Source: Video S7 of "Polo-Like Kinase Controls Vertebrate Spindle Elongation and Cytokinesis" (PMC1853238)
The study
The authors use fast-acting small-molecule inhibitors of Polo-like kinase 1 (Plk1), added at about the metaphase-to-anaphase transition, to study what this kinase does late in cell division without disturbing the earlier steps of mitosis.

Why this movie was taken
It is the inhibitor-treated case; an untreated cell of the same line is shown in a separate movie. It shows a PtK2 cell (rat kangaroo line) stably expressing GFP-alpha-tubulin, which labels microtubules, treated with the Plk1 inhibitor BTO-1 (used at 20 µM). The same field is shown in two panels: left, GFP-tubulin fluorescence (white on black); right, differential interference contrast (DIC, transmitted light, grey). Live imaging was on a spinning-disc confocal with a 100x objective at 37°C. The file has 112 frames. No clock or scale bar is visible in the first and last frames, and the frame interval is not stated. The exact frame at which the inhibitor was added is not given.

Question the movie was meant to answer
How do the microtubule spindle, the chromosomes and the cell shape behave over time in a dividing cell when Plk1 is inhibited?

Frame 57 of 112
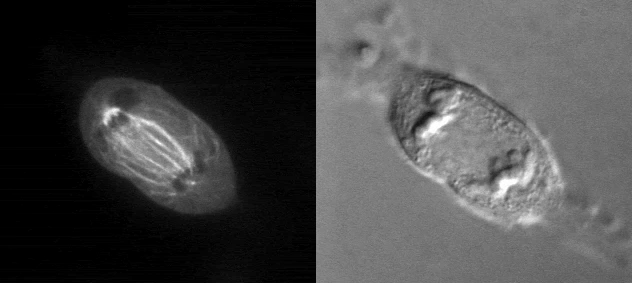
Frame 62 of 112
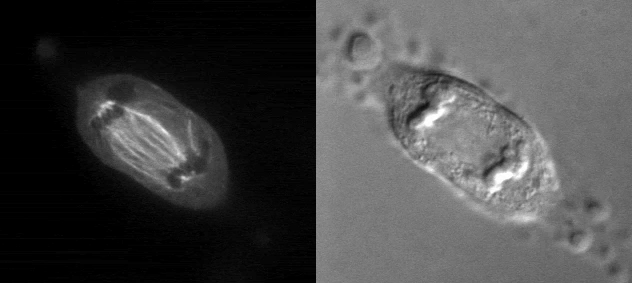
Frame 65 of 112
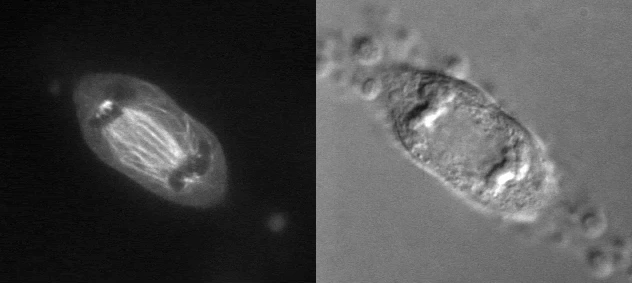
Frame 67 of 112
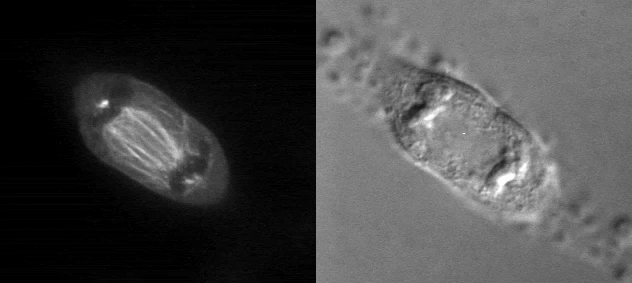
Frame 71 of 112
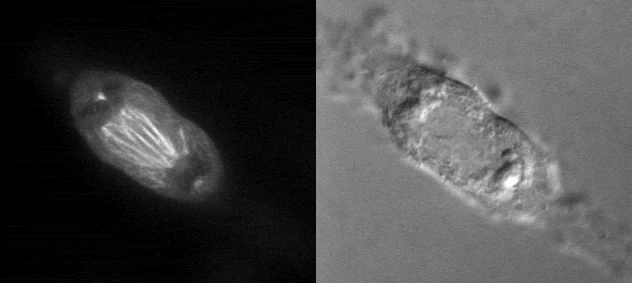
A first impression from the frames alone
Equatorial contraction see-saws between opposite flanks without closing. Seen: the flank away from the peripheral bundle notches by frame 57 and relaxes by 62-65. The opposite flank then dips and leads through about frames 71-85, and relaxes while the first flank cuts in again from about frame 87. Both are concave together only around frames 76-85. The episodes appear to lengthen, roughly 10, then 20, then 25 frames. Known: Plk1 promotes Ect2 recruitment and equatorial RhoA activation. Inference: the equatorial signal may fall near a threshold at which one flank contracts at a time, either competing for a limited activator or myosin pool or relaxing through delayed negative feedback. Delay or simple absence of furrowing would not by itself predict alternation.

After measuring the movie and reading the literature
One drugged cell's waist tightens unevenly, side by side
In the single kangaroo-rat cell filmed with its Plk1 kinase blocked, the two sides of the waist take turns at moving inward while the waist narrows slowly; only one of the sides clearly slips back, by a few pixels, and the cause is untested.

First, the limits. This is 1 treated PtK2 cell. RhoA and myosin reporters, z-stacks and further cells are missing, so cause is untested. The one see-saw test that could be run, anticorrelation of the flanks, gave no stable sign.

Without Plk1 activity a dividing cell should fail to gather Rho and its activator at its equator. The source shows this in HeLa (Fig 5) but says adherent PtK2 cells still furrow late and slowly (Fig S1). The first reader saw the two sides of such a waist contracting in turn.

The order is real in this cell. The lower-left dent peaks near frame 57 (about 3 px) and levels by 66; the upper-right peaks near 85 (7-8 px); the lower-left leads again from about 87. The edges also advance in turn: the upper-right moves in about 12 px over frames 63-74 while the lower-left moves about 2, then the lower-left moves in 8 px over 78-91 while the upper-right gains nothing. DIC tracking agrees.

It is not a clean see-saw. Of two claimed relaxations, one is an outward movement. The first dent ends because its shoulders come in faster than its waist, which itself keeps advancing by 3-5 px. In the second, the upper-right edge retreats 2.5-4 px while the opposite edge advances about as far and width holds near 64 px. That exceeds the frame scatter of 0.5-1.1 px, but tilt or sideways drift through one focal plane could contribute, since the DIC chromatin leaves focus over 70-80. Both flanks are concave together for about 28 frames, and the waist narrows from about 101 to 64 px without oscillating before reopening slightly.

Replication cannot be judged. S5 is this same cell and S4 the same control as S6. The 1 control PtK2 cell furrows on both sides together, at 43.5 and 40.7 px by frame 78, so the measurement detects a true furrow.

My reading, about 70% likely, is weak uneven residual furrowing with moving shoulders and a small sideways shift. Threshold competition or delayed feedback is about 11%. The slow furrowing is the authors' own result; their across-the-waist width cannot show the flanks, though Fig S1A catches one notch at 20 min and the other at 30. The nearest other paper opened reports weak transient furrows in 7 Plk1-inactive human cells (PMC2680336). What remains new is the order of advance in one cell. Several BTO-1 PtK2 cells with z-stacks and myosin II would test it.

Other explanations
1. Rolling, tilting or sideways drift of one constriction through a single focal plane: about 14% as main cause. For: constant width with both edges moving the same way at 85-91; focus loss over 70-80; drift was not removed. Against: UR shoulders hold still at 85-91, and the first notch ends differently.
2. Near-threshold RhoA or myosin competition, or delayed feedback, making flanks contract in turn (first reader): about 11%. For: dents and inward movement both go LL, UR, LL in two channels. Against: LL never retreats, no robust anticorrelation, no oscillation of width, 3 episodes in 1 cell. Mechanism untested: no reporter. Fig 5 shows Rho and Rho-GEF lost from the equator, but in fixed BI-2536 HeLa cells.
3. Measurement artefact from blebs and auto-scaling: about 5%. For: scaled frames, blebs at 95-97. Against: three thresholds, five windows and DIC agree up to about frame 93.

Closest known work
Nearest besides the source: PMC2680336 (opened, passages): of Plk1-inactive human cells, 21 had no furrow and 7 formed 'weak transient furrows that quickly collapsed'. Same: weak, unstable furrowing. Differs: flanks not separated in the passages found.
PMC1853238 (source, opened): slow partial furrowing in BTO-1 PtK2; flanks not separated.
PMC5177604 (opened, passages): local membrane ECT2 gives a unilateral furrow, so one flank can contract alone. Differs: optogenetic, no alternation found.
PMC4949487 (opened, passages): adhesion makes furrows asymmetric top to bottom. Differs: axis, no drug.
PMC2680334 (opened, passages): Plk1-Ect2 mechanism; nothing on alternation found.
PMC12013513 and PMC4905281: search abstracts only.
Left as new: only the order LL, UR, LL of inward movement, in 1 cell.

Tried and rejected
First contour traced haze outside the cell; discarded. Depth spikes in frames 1-25 come from the higher thresholds on dim cytoplasm; ignored. S5 and S4 rejected as replicates. Concavity alone rejected as evidence of contraction and relaxation, because shoulders move. Anticorrelation tested, sign unstable. Lengthening of episodes dropped. Control segmentation before about frame 52 is noisy. My first filing said the flanks merely reshape; the edge tracks also show stop-and-go advance of the two flanks, so that was narrowed and rival 2 raised slightly.

